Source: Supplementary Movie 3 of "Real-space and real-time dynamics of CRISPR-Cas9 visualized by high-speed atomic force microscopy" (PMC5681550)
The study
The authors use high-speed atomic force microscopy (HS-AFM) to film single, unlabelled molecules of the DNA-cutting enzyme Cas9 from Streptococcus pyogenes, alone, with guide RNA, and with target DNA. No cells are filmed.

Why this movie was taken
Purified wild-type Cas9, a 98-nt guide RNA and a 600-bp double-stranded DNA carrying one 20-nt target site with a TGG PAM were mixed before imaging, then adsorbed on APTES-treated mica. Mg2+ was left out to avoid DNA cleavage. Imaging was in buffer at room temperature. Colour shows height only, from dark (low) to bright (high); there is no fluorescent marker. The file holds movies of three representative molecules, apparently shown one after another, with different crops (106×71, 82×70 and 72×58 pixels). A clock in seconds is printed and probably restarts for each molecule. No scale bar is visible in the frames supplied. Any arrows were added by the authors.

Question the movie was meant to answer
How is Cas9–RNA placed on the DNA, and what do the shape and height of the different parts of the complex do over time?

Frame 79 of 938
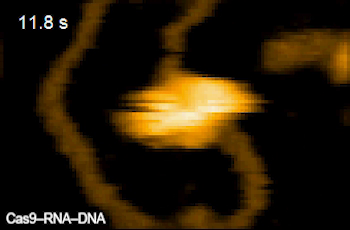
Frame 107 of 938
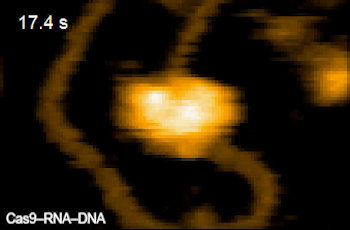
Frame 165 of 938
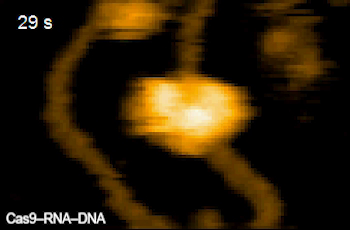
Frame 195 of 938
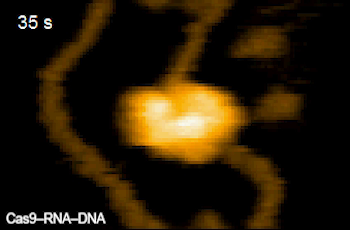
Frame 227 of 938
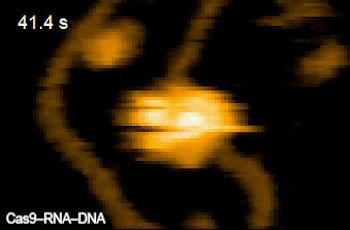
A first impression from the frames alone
The streaky margin of the first complex may be the same flexible part as the flank point in the other two, and it lies on the opposite scan side. Seen: the second and third complexes repeatedly show a point on the flank between the tallest and the separate peak. In the first complex the intermittently streaky margin also lies between these two peaks, but it faces the other scan side because the molecule is turned. The notes treat the two features separately and largely blame the flank point on poor tip tracking of one side. Inference: a shared position relative to the peaks favours a real mobile element, perhaps a guide RNA hairpin or a domain edge. Scan-side raggedness clearly exists too, and the streaks of the first complex are less pointed.

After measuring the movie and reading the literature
Cas9's ragged edge turns with the molecule
In high-speed AFM movies of eight Cas9 molecules gripping DNA, the edge beside the recognition lobe flickers slightly more than the rest in seven, whichever way the molecule is turned, but the effect is small and whether that part really moves is untested.

Cas9 bound to its target shows a tall central HNH domain, a separate REC1 peak and a third peak on the nuclease side. The first reader noticed that the streaky lower margin of the first complex and the pointed flank of the other two both lie between the first two peaks, and asked whether they are one flexible part. The decisive tests, a rotated scan, retrace images and trimmed complexes, cannot be run on this video.

The positional claim holds in 3 of 3. Matching peaks and DNA exits without mirroring, the first complex rotates onto the others with the smallest residual of eight pairings, and the three rotations agree. Its ragged lower-left margin lands on their right flank. By the authors' labels and models this is the outside of the recognition lobe, REC2/REC3, next to HNH. No RNA stem projects there, so a guide hairpin is unlikely.

Does the raggedness follow molecule or scanner? Movie 3 alone cannot say (label-swap p=0.17). I therefore oriented five more DNA-bound molecules from Movies 4 and 5. The lobe-side rim is rougher in 7 of 8, on average 1.29-fold (p=0.0002), and in 4 of the 5 whose lobe does not face right (1.24, p=0.009); one is opposite. It survives leaving out any molecule, landmark noise, and using only the second complex's frames after its image change (1.26, p=0.0003).

Several results limit this. The second complex passes through a probable tip change between frames 479 and 491: its DNA narrows from 28 to 22 px and its ratio falls from 1.77 to 1.23, so its early spikes are largely instrumental, as the notes suspected. The excess vanishes higher on the flank (1.04 and 0.98) and is 1.11 after dividing by slope, so a low or pointed edge magnifying ordinary noise may explain much of it. The first complex mainly loses edge, the second has a fixed short point, and nothing persists between frames. A shared location is seen; one moving element is not demonstrated.

The paper calls REC steady from large boxes and does not discuss this edge, though two of six REC traces with Mg show small dips. Simulations and cryo-EM already place mobility in REC2, REC3 and HNH, so a soft edge would be expected. Verdict: shared location confirmed, small molecule-linked roughness likely in these eight, cause and motion untested.

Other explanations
1. Pure scan-direction or feedback artefact (about 0.2). For: B's early streaks affect the whole right flank and shrink when the DNA also narrows; Movie 3 alone gives p=0.17; the scan-frame profile has the two horizontal maxima expected of line jitter (1.15, 1.06). Against: A's maximum is lower left; the label-swap test across 8 favours the molecule, also without B's early frames.
2. Fixed geometry: a low, gently sloped or pointed edge turns ordinary height noise into rim movement (about 0.2). For: slope-normalised effect only 1.11; absent high on the flank; B's point is a steady outline feature. Against: raw height SD is also higher, and slope shows no consistent lobe-side difference (1.09, p=0.43).
3. Spill-over from HNH jumps (about 0.07). For: HNH lies beside this edge and moves; B's correlation with HNH height is significant (+0.32, p=0.004). Against: A -0.14, C -0.04, mixed sign; ratios hold in Movie 3 without low-HNH frames. Not tested in Movies 4-5.
4. Guide RNA hairpin (about 0.03). Against: in the authors' models the RNA stems project beyond REC1 and at the RuvC/PI end, not on the REC2 side.

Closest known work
Nearest: PMC6292676 (opened, passages): simulations in which REC2 moves outward by about 8 angstrom and REC3 opens as HNH moves, citing smFRET for REC flexibility and lower cryo-EM resolution of HNH and REC2. Same region; not AFM, and far smaller and faster than the rim excursions here.
PMC9433323 (opened, passages): cryo-EM R-loop states; most variability in PAM-distal duplex, REC2, REC3 and HNH, with REC1, RuvC and PI nearly identical. Same ranking of mobile parts; no real-time edge signal.
PMC5681550 (opened): source paper; same molecules, HNH fluctuates, REC called steady.
PMC5680257 (abstract only): cryo-EM of an HNH state close to cleavage.
Left as new: only that this edge is slightly rougher in the molecule frame in 7 of 8 filmed complexes.

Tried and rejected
Whole-image registration could not orient A; landmarks used instead. First DEFGH-only test with the wider spread measure: 1.17, p=0.10 (before landmark G and box D were corrected). A, B, C alone: label-swap p=0.17 at 0.45, 0.68 at 0.55. Contours 0.55 and 0.60: null. Slope normalisation: shrinks to 1.11. Movie 2 as scan-side control: molecule 1 right/left 3.30/2.99, up/down 1.88/2.30, so horizontal jitter exists; molecule 3 shows little. Visual lead only: B's point looks rounded off in frames 485-487 with HNH displaced, but during the image change.

